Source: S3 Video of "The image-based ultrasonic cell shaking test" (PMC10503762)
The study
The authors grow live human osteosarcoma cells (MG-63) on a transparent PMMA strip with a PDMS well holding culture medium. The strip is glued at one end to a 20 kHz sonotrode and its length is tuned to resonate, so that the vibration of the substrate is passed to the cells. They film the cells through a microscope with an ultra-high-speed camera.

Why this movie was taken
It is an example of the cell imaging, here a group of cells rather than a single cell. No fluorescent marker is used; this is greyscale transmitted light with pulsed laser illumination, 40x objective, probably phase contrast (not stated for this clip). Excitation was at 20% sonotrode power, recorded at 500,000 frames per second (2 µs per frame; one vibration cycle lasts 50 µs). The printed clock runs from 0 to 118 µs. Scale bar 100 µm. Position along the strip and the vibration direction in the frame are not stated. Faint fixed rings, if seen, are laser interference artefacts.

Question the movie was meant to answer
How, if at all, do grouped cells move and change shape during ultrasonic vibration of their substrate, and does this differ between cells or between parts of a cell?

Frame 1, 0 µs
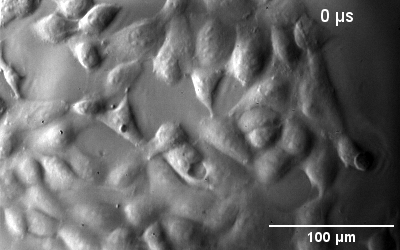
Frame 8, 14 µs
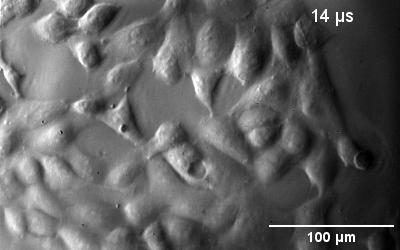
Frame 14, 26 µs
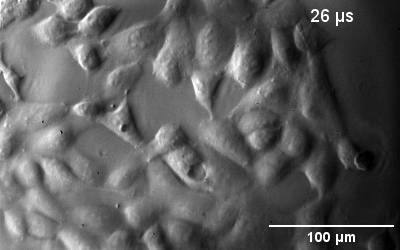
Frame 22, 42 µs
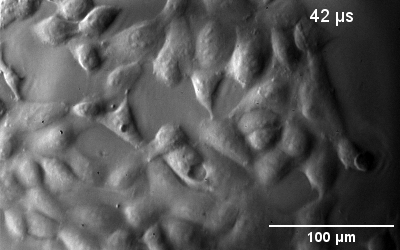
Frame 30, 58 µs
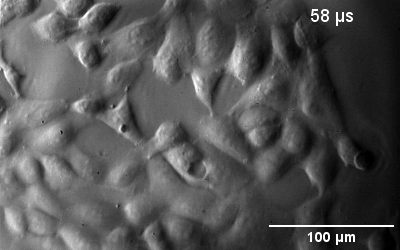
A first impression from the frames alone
A loosely coupled round body swings about one third as far as the layer and 6-7 µs late, in both cycles. Seen and tracked in the earlier notes: the body reaches its limits near 40, 65 and 90 µs and again near 115 µs, while the layer turns near 34, 59, 84 and 109 µs. It travels about 0.7-0.9 µm per half cycle while the touching cell travels about 2-3 µm, so the contact is sheared by about 1.2 µm each way without visible separation. Established: in water at 20 kHz, oscillating flow above a moving wall decays and lags over about 4 µm; at that depth the swing falls to about 37% with a delay near 8 µs, close to what is seen. Inference: this is a rounded or dying cell, a large bleb or debris, either raised above the strip or held by a soft tether. The unequal motion of two touching objects makes the clip a natural test of attachment strength. The delay repeats unchanged, which argues for viscoelastic lag over progressive detachment.

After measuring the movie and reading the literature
A round body swings less, later than neighbours
When the dish floor shakes 20,000 times a second, one round body at the edge of a cell layer moves only about 37% as far as the cell it appears to touch and turns about 7 microseconds later, probably because it is weakly held and partly carried by the surrounding fluid, though neither was tested directly.

Not tested: how high the body sits, whether it is alive, and what holds it. No film here can settle these, so cause is inference; the motion itself is measured.

The film shows living bone-tumour cells on a plastic strip shaken at 20 kHz. The layer moves as one: clean cell patches swing 1.79-1.92 px, about 1.5 µm either way. One dark round body at the outer edge does not. It swings 0.69 px, about 0.55 µm, or 37% of the layer, and turns 6.6 µs later. The cell tip it appears to touch follows the layer within 0.2 µs. Two cycles agree to 0.01 px and 0.1 µs. Whole-disc masks give 33-40% and 6.1-7.0 µs; the side away from the neighbour gives 38% and 7.5 µs, but the side nearest gives 53% and 3.7 µs, through contamination or true deformation. Fixed dirt specks read 0.05 px. The first reader's ratio and timing hold; the stated travel was low.

The same tracking in five other films found reduced, late motion in 5 of 8 rounded bodies, all in S5 and S7. Two in S5 swing only about 20% and lag 11 µs. Three of 8 nearly follow their surroundings: a dark body on a cluster in S5, one in S4, one in S1. A round pair within the main layer also follows it. Roundness alone is therefore not enough, and missing neighbours, the authors' own suggestion, fits too. My S1 tracks reproduce their plot: scratch 3.6 µm, cell body 75% and 7.4 µs late.

Water beside a shaken wall follows it less and later with height; the body's far side lies near that curve at about 3.8 µm. A free 16 µm sphere in a simple model swings too little (16-18%), and one added viscous link brings both numbers into range. The same model does not fit the S5 bodies well: it predicts lags 2-3 µs too short unless they hover, and then too little swing. Attached cells in S4 and S7 approach the main body's values. So weak attachment with fluid drive is favoured, about 60%, over a tall attached cell shearing over its foot, about 30%.

The nearest paper is the source itself, which reports lagging cell bodies but, in what I read, neither this body nor fluid drive. Vibrating-sensor studies read amplitude and phase vertically. This is a new case of a known effect. Its use is a caution: lag alone need not measure cell stiffness.

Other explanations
1. Attached tall cell or bleb whose top shears over a fixed foot (viscoelastic and inertial, as the paper proposes for cell bodies). About 30%. For: S4 centre and S7 round top come within 0.1 in ratio and about 1 µs of the main body; the top-bottom difference inside the body could be real shear; the paper's point about missing neighbours also fits, since the round pair inside the main layer (ratio 1.02, lag about 0) and the S5 dark body on a cluster move with their surroundings. Against: other attached bodies keep more swing for their lag (S1 0.75/7.4; S4 0.65/6.7). Not excluded.
2. Purely elastic tether. Unlikely (<5%): the model gives 15 µs lag at ratio 0.39. Only three damping fractions were scanned, so mixed spring and damper tethers are not excluded.
3. Spring with drag against still fluid, ignoring the near-wall flow. Unlikely (<5%): inference only, a 6.6 µs lag would leave ratio about 0.67.
4. Optical or tracking artefact (fixed fringes, neighbour in the patch, shading). About 4%. Against: the side away from the neighbour lags more; fixed specks read 0.05 px; the touching cell reads 1.01 and 0.2 µs; S1 tracks reproduce Fig 18. Neighbour contamination of the top half does remain likely. No synthetic-shift test was run.
5. Progressive detachment. Not supported over these two cycles: equal within 0.01 px and 0.1 µs; 120 µs is too short to say more.

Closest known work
PMC10503762 (opened; nearest): same assay and same effect in kind, a cell body lagging with less swing. Differs: a spread single cell at 0.75, explained by inertia. Left as new: the amplitude and lag of one round body beside a layer, and the comparison across 8 rounded bodies.
PMC6481704 (opened by passages): amplitude ratio and phase of adherent cancer cells on a vertically vibrating sensor near 32 kHz with a Kelvin-Voigt model; differs in vertical nanometre height oscillation and no loosely held bodies filmed.
PMC7393350 (opened by passages): same sensors through the cell cycle, with reduced inertial coupling at mitotic rounding; no lateral imaging.
PMC4419684, PMC11223097 (abstracts only): particles on shear-mode quartz crystals in liquid, contact stiffness and hydrodynamics.
PMC9583098 (abstract only): adhesion strength from streaming-driven detachment.
Decay and lag of fluid above an oscillating wall is textbook knowledge.

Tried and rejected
Not used because of poor tracking or overlap: S1 dark object cut by the top edge (0.11, about 26 µs, which would otherwise be an extreme case), S1 attachment-point patch, S1 out-of-focus blob, S4 second body of the pair (near the clock text, correlation 0.70; nominally 0.88, 2.7 µs), S5 dot2. The S5 bottom body lies close to the frame edge and is used with that caution. Triangle-cell patch (0.61) contains camera-fixed dirt. Fringe patch (0.57 px, about 7.8 µs) agrees but is noisier. Fixspot patch in a check followed the moving cell, so tight specks were used instead. Whole-field map gave no output. Elastic-only and still-fluid models rejected. No certain bare-floor reference in the main movie, so the layer is the reference; this is a limit. Author search found no follow-up on cells.

